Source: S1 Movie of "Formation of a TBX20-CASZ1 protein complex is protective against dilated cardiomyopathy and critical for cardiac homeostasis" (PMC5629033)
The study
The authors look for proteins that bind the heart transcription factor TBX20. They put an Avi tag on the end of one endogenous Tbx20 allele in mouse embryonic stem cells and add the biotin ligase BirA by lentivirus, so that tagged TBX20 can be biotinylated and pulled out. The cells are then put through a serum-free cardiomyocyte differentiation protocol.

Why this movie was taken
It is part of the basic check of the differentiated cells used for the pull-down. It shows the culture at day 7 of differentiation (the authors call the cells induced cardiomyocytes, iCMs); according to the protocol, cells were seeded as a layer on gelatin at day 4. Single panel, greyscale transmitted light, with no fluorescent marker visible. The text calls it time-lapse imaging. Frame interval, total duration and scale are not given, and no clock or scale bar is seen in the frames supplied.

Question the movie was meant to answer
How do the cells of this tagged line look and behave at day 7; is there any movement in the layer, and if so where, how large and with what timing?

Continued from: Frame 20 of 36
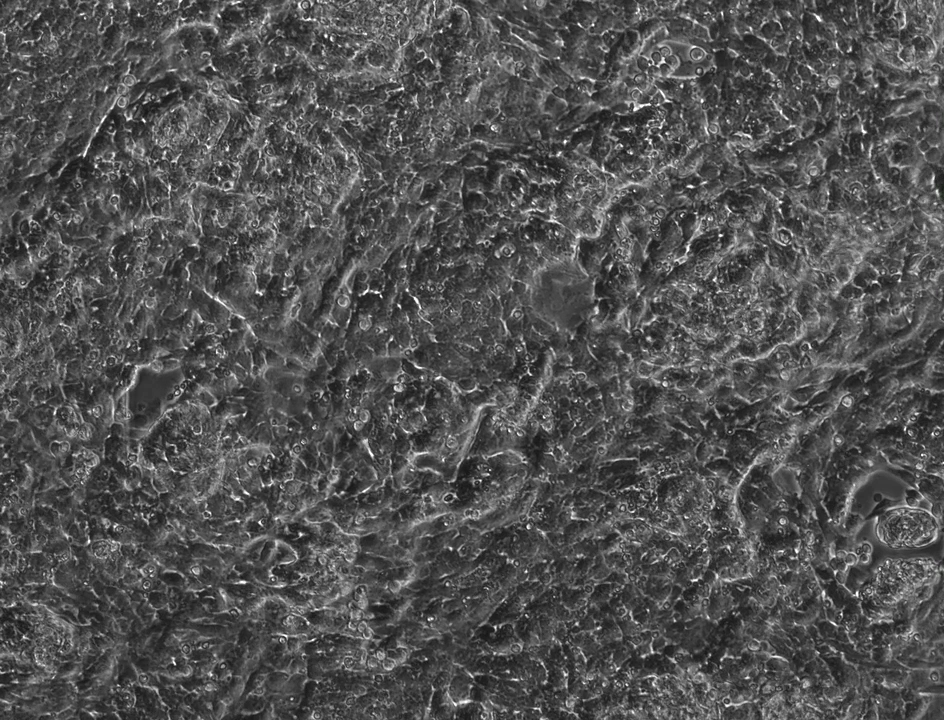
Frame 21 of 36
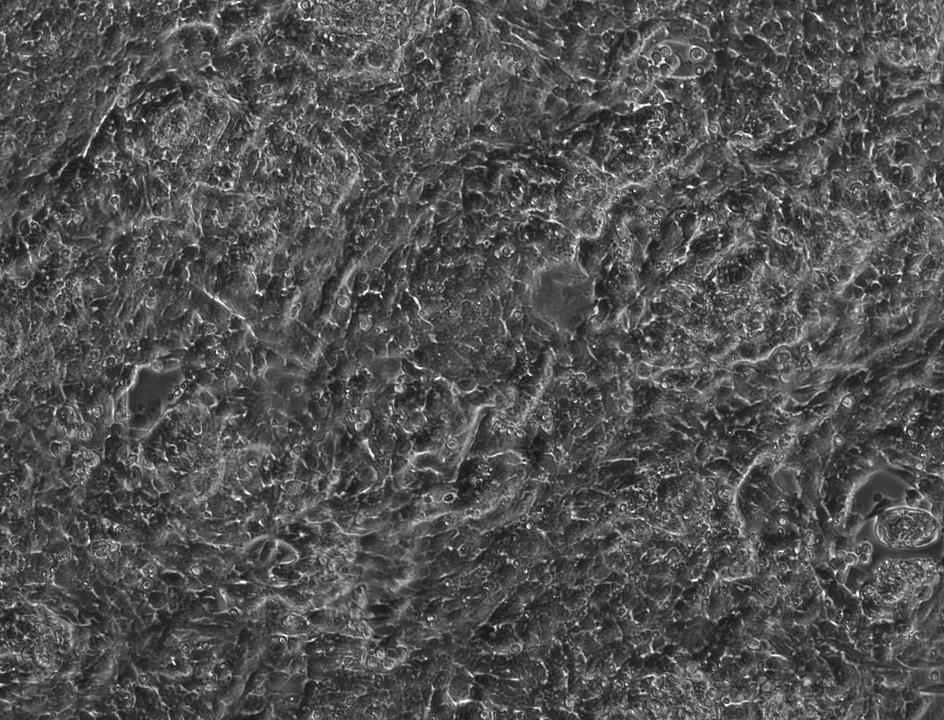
The patch beyond the central gap is probably already relaxing from its fifth beat. The granular mound has recovered most of its shape and detail, while the far side is only about halfway back. Cells at the field edge beyond it have just become strongly shortened and probably still pull on it, so the uneven release need not mean slower calcium removal.

Lower in the sheet, between the left-hand gap and the centre, cells lose detail into soft bands and contract. They have done so about one frame after the patch in each turn. A fixed lag favours linked activity, such as conduction through gap junctions, over unrelated twitching, and the granular cells below the left-hand gap, still at rest, should be the later link in this chain.

The group in the lower corner of the field contracts as the lower-edge group lets go, again one frame behind it. The bare areas and the rounded cluster hardly move.

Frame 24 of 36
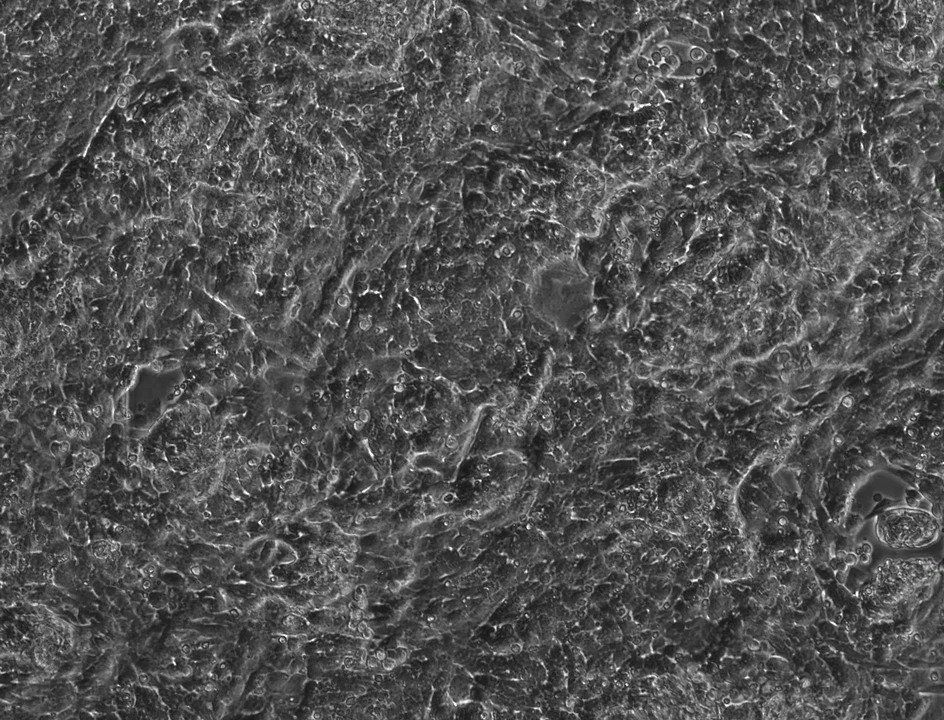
The contraction probably travels most of the way round the sheet and reaches the patch beyond the central gap for its sixth beat. In the first step the lower sheet and the granular cells just below the left-hand gap shorten strongly; in the next these relax and the cells above the strand contract. By this frame those above the central gap have shortened, the far side of the patch blurs into stretched haze, and the mound and the ridge below it have started to move.

The lower group does not simply relax while the patch rests: it is first at the height of its own beat. Each region is quiet for most of the turn, which would leave time for calcium stores and membrane to recover before excitation returns.

Contraction in the patch again comes four to five frames after the last, so the circuit time is steady at this sampling. A wave returning by its own path needs no pacemaker, but a regular pacemaker feeding a one-way path round the sheet is not excluded. The real rate stays unknown.

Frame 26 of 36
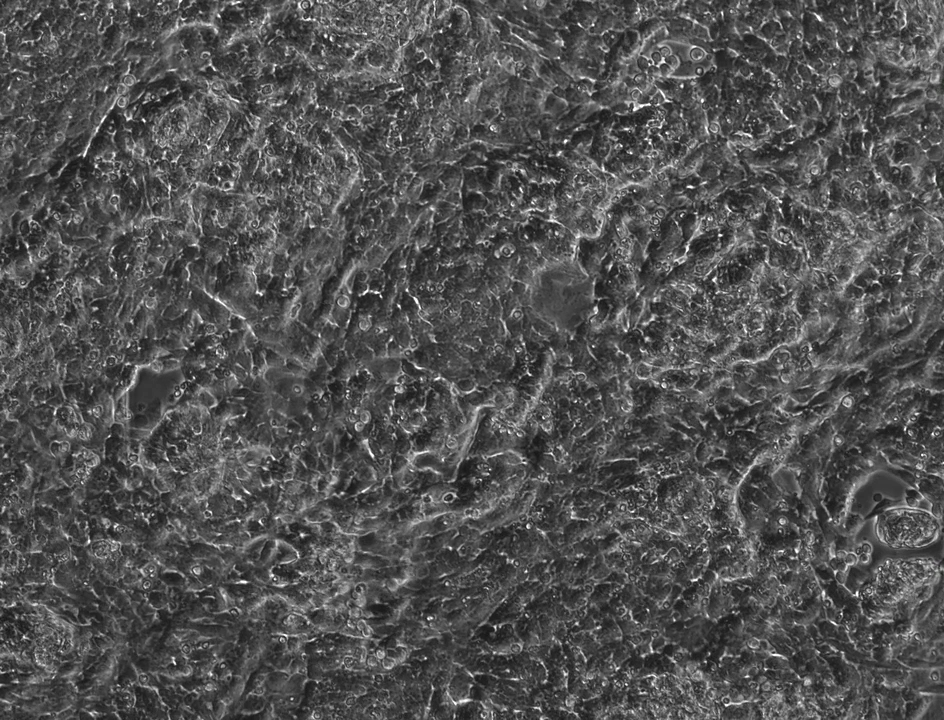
The patch beyond the central gap is probably letting go of its sixth beat. The granular mound reaches its strongest shortening midway, when field-edge cells beyond the patch also contract, and it is back at rest by this frame, with some haze left on the far side. In the third beat, too, the mound was late to peak but sharp to release, while the far side recovered gradually; later excitation, slower calcium removal or pull from the field-edge cells could each cause that.

By this frame the contraction has reached the lower sheet and the granular cells just below the left-hand gap. Both are strongly drawn in, and the curved bands along the granular cells' edge have given way as their outlines converge. They shorten as the patch lets go, again about half a cycle apart.

The unbroken order makes conduction round the sheet the best explanation, although only an electrical or calcium signal could prove it. The lower-corner group beats midway through the interval, on its shorter cycle.

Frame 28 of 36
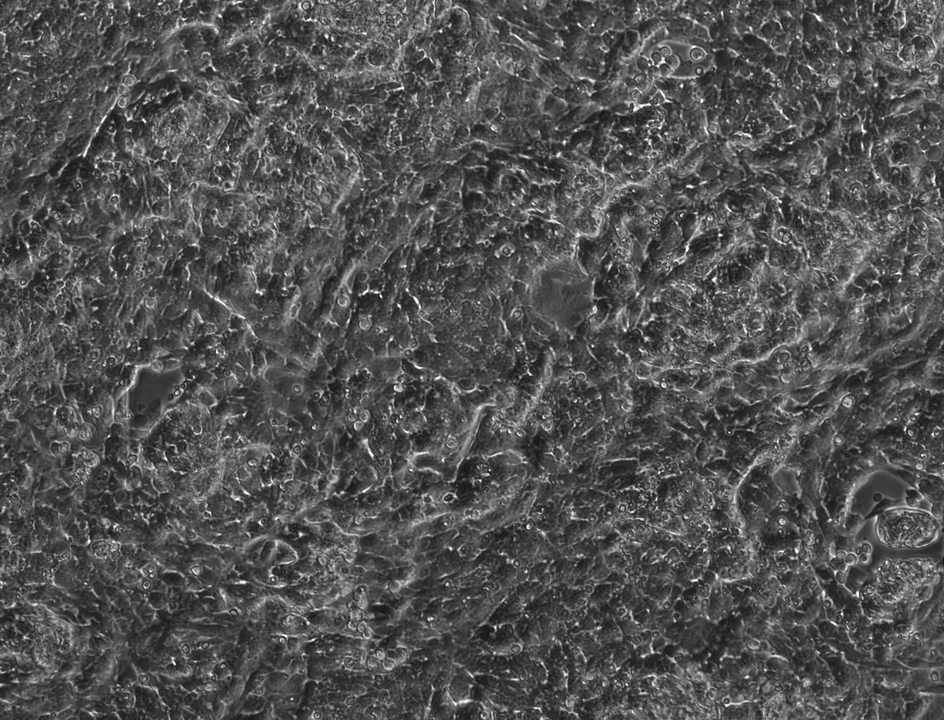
The contraction probably passes from the lower half of the sheet to the cells above the strand and then to those above the central gap. The lower sheet relaxes first, with its separate outlines returning; the granular cells below the left-hand gap follow and are at rest by this frame, when their curved edge is clear again. Midway, the cells above the strand are strongly shortened, and by this frame those above the central gap have taken over.

The patch beyond the gap finishes its release and rests, so the contracting region is once more just behind it. At rest, calcium in these cells has presumably been returned to the sarcoplasmic reticulum and myosin has let go, leaving them ready to be excited.

Each turn repeats the same path with no visible skipped group. Seven returns to the strand in this order make a chance alignment of separate pacemaker sites very unlikely, though a fixed driver outside the field remains possible. The lower-edge and lower-corner groups also beat, one after the other.

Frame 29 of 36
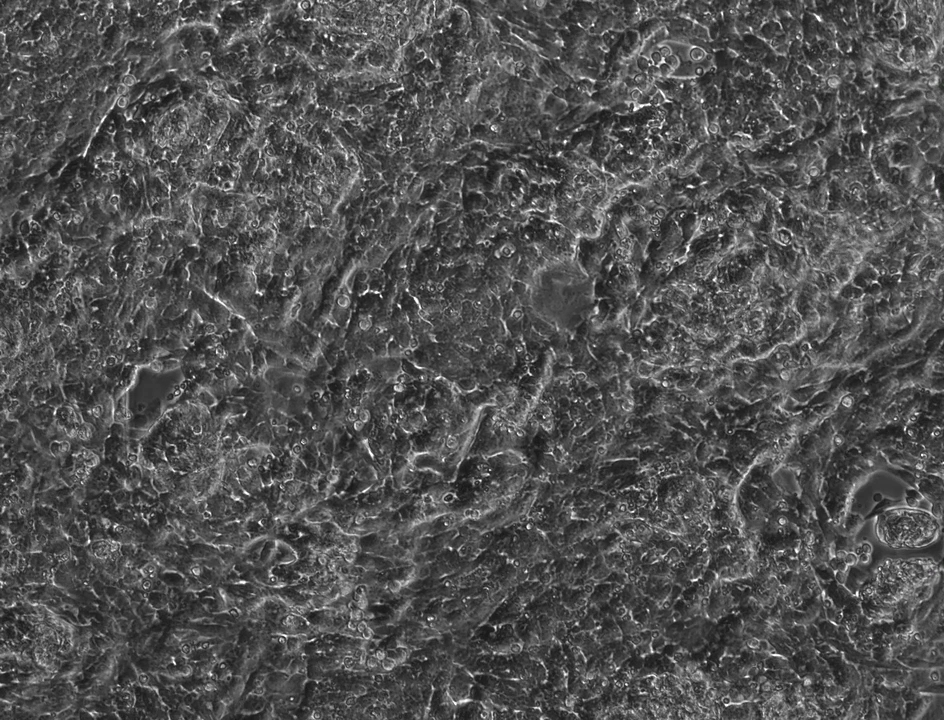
The patch beyond the central gap is probably making its seventh contraction, and a strong one. Within this single step the granular mound, the ridge below it and the far side all draw inward, with the stretched haze and converging outlines of the earlier beats. The shift is as large as in the fifth beat, which was also caught near its peak. Smaller-looking beats, such as the third and sixth, were sampled earlier or later in the cycle, so contraction strength need not vary.

The cells above the central gap let go in the same step, which again places the handover at that gap. Calcium release triggered by excitation arriving from those cells would account for it; passive stretch would not, because the patch shortens while its neighbours release.

The lower sheet and the granular cells below the left-hand gap are still at rest, as they should be if their turn comes one to two frames later. Field-edge cells beyond the patch have begun to shift.

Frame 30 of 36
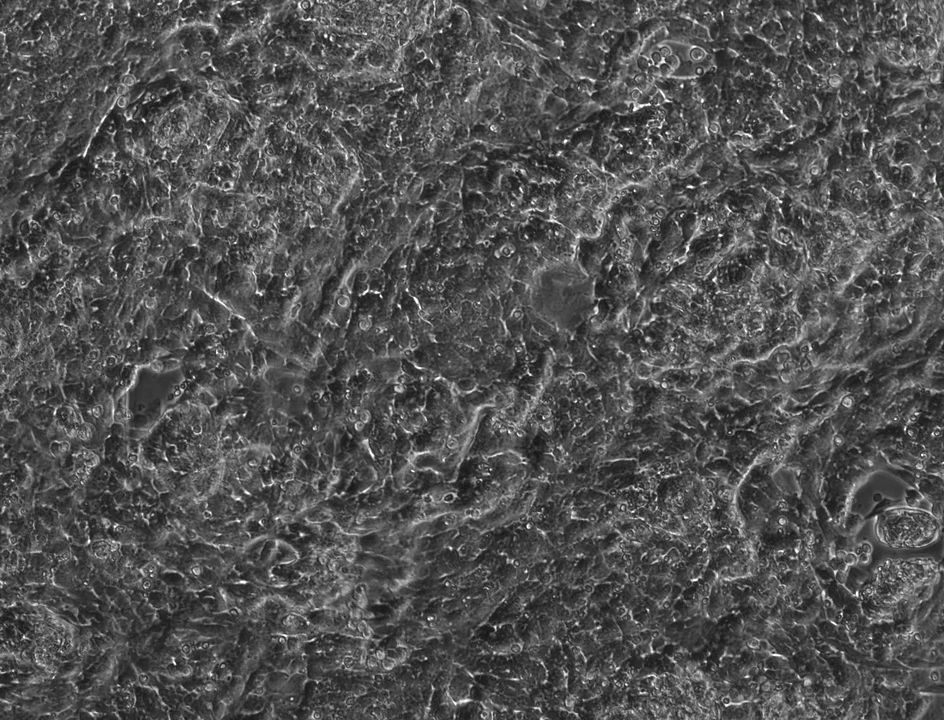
The patch beyond the central gap is probably already relaxing from its seventh beat. The granular mound and the ridge below it slide most of the way back within this single step, and separate outlines return; the far side is about half recovered. Field-edge cells beyond it now reach their strongest shortening, so part of the remaining haze is probably stretch passed on by them.

Lower in the sheet, between the left-hand gap and the centre, cells lose their outlines into soft bands and contract as the patch lets go. The fifth beat, also sampled frame by frame, showed the same order and nearly the same delay. Conduction through gap junctions would produce a fixed lag of this kind; pacemaker sites with slightly different rates would have drifted apart over seven beats.

The granular cells just below the left-hand gap are still at rest, as in the same step of the fifth beat. The rounded cluster and the margin beyond the left-hand gap remain almost still.

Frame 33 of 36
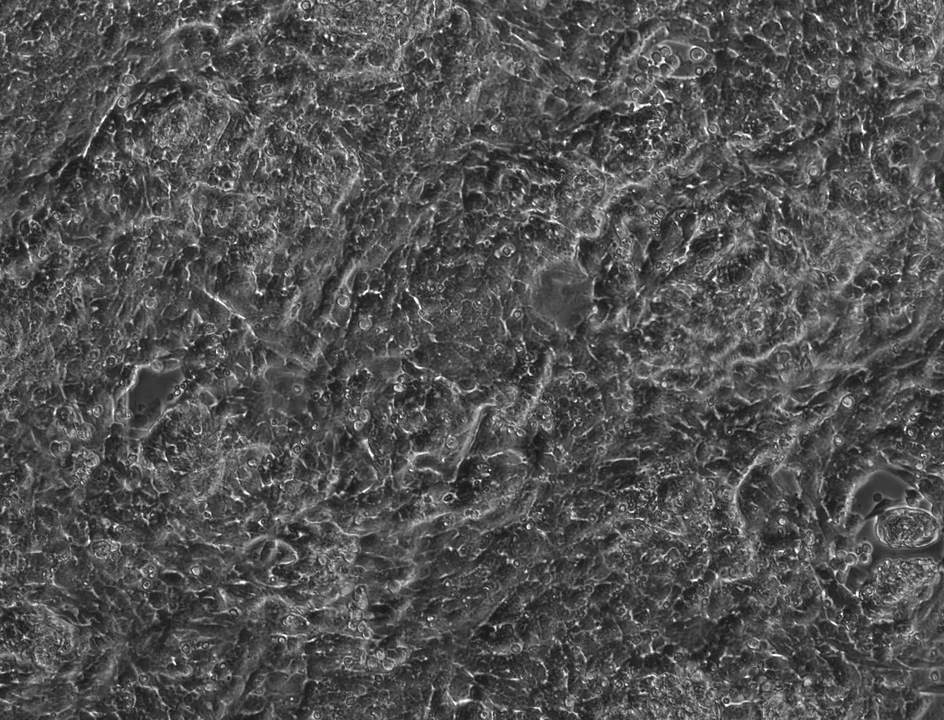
The contraction probably comes round the sheet again and starts the eighth beat of the patch beyond the central gap. The lower sheet and the granular cells just below the left-hand gap shorten in the first step, the cells above the strand in the second, and by this frame those above the central gap are shortened and the patch's far side blurs, with the mound beginning to follow. The granular cells below the left-hand gap are by then at rest, with their curved bands clear.

Counting the frame where each contraction of the patch shows most clearly, the eight beats are spaced 4, 4, 5, 4, 4, 5 and 4 frames apart. A steady circuit of about 4.4 frames sampled at whole frames gives this pattern, so no beat-to-beat variation is needed.

The groups at the lower edge and lower corner repeat faster, about every 3.6 frames, and have slipped steadily in phase against the rest. They are probably driven separately, with excitation failing to cross the quiet band of cells between them and the main sheet.

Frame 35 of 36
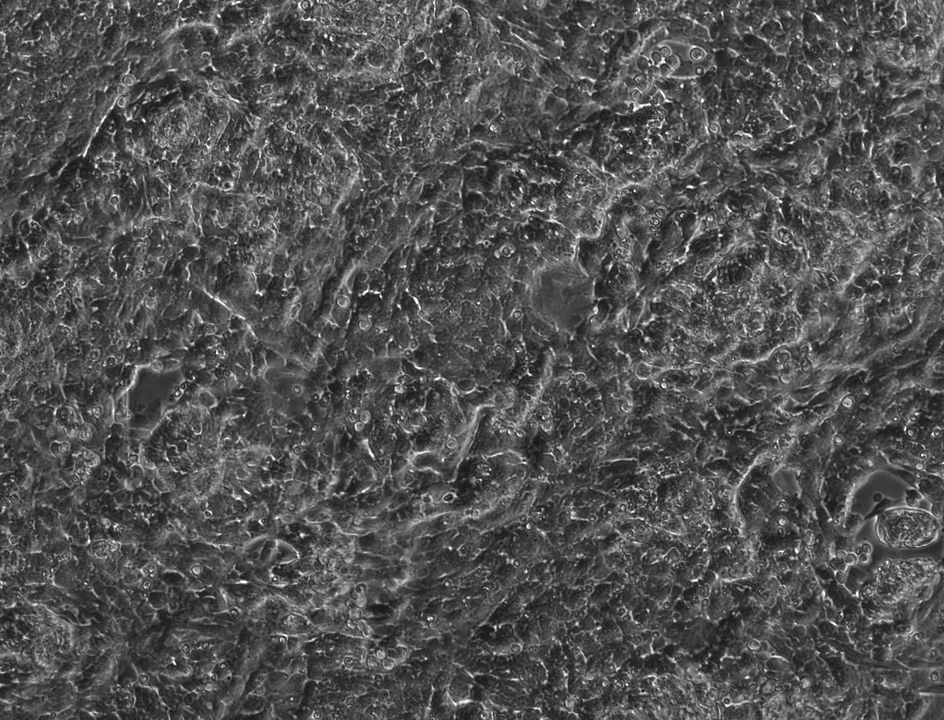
The patch beyond the central gap is probably relaxing from its eighth beat. The granular mound shortens further midway while the far side begins to release, and by this frame the mound and the ridge below it are back at rest, with slight haze left on the far side. The third and sixth beats, caught at the same stage, looked the same, so this order probably belongs to the patch. Field-edge cells contract midway and may stretch the far side as they do.

Contraction has meanwhile moved into the lower sheet and the granular cells just below the left-hand gap, both strongly drawn in by this frame. Their outlines converge and the curved bands blur. They again shorten as the patch relaxes, with the lag of every earlier turn.

Reversible movement that circulates in a fixed order is best explained by spontaneous beating of electrically coupled cardiomyocytes, although it cannot show what tagged TBX20 contributes. The lower-edge group also beats at this frame, coinciding only because its faster cycle has come round.

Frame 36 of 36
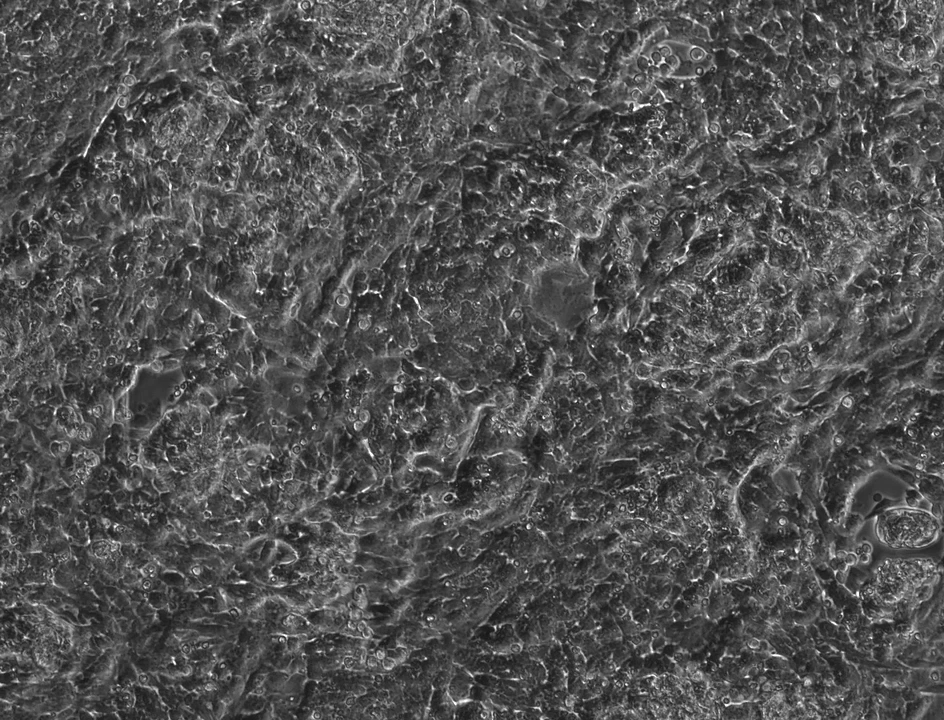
The contraction is probably starting another turn of the sheet. In this single step the cells above the bright strand draw together strongly, the same state they showed at the start of the movie and their ninth contraction in all. The lower sheet lets go, and the granular cells just below the left-hand gap are partly released, so the shortening has again been handed from that side to the strand. The strand itself is tugged by its neighbours.

Beyond the central gap the patch rests, as expected half a cycle after its beat. Eight complete turns in 35 frames give a circuit of about 4.4 frames, with no sign of slowing or of a change in path.

The lower-corner group contracts as the lower-edge group lets go, still to their own faster timing. The movie therefore ends with the sheet beating, most probably as a wave of excitation running round a fixed centre. Without a frame interval the true rate stays unknown, and without calcium or voltage signals so does the mechanism.

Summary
At day 7 these mouse stem-cell derivatives form a nearly confluent, mixed-looking sheet, and most of it beats. About two thirds of the field shares one rhythm, but its parts shorten in turn, each for about a third of the cycle. Cells above the bright strand contract first, then those above the central gap, the patch beyond it with its granular mound, cells at the field edge and in the lower sheet, the granular cells below the left-hand gap, and the strand group again. In the order played the contraction circles clockwise around a region beside the central gap, on the side facing the left-hand gap, once every 4.4 frames or so, for eight turns.

The main patch contracts around frames 3, 7, 11, 16, 20, 24, 29 and 33. The strand group leads it by about two frames, and the left-gap granular cells follow about two frames later (5, 9, 13, 18, 22, 26, 31 and 35). Two groups at the lower edge and lower corner beat faster, about every 3.6 frames, and slip in phase against the rest. Cells return to their places after each beat, so neither stage drift nor migration explains the movement.

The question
The movie answers most of it. The attached sheet beats regularly over most of its area, strongest in the patch beyond the central gap and in the field-edge cells. Displacement is small, mostly one pixel and at most about two, a tenth of a cell width or less. Outlines converge within most active groups, as in active shortening. The margin beyond the left-hand gap, a band above the lower-edge groups and the rounded cluster barely move.

The frame interval is unknown, so no rate follows, and coarse sampling could hide faster beats or even reverse the apparent direction. The patch and the left-gap cells deform faster than they recover, as muscle usually does, which favours the direction seen; other groups are less clear. The tagged line can therefore very probably make coupled, beating cardiomyocytes, but the movie shows neither their proportion nor whether tagged TBX20 works normally.

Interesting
1. A single wave running round a closed path, called re-entry, is the simplest explanation for the circulating order. Spontaneous re-entry occurs in neonatal rat cardiomyocyte monolayers (PMC4452796) and in an atrial myocyte line, where it stayed around a fixed core (PMC6004038). Slow conduction, about 5.5 cm/s in strands of mouse stem-cell cardiomyocytes (PMC4585316), should favour it. I am confident of the order and less so of the cause; a pacemaker feeding a one-way path could look alike. Fast calcium or voltage imaging would show whether excitation circulates, and a cut from the centre to the edge should stop it.

2. The lower-edge and lower-corner groups keep a separate, faster rhythm, with the corner group one frame behind. A band of poorly coupled or non-cardiac cells probably blocks conduction. I am confident of the two rhythms and unsure of the block. Staining the same field for cardiac troponin T and connexin 43, and pacing from either side, would test it.

3. In the main patch the far side starts no later than the mound but recovers more gradually. Field-edge cells contract just then, so passive stretch may explain this better than slow calcium reuptake. My confidence is low to moderate. Calcium imaging alongside motion tracking, with SERCA partly inhibited, would separate the two.

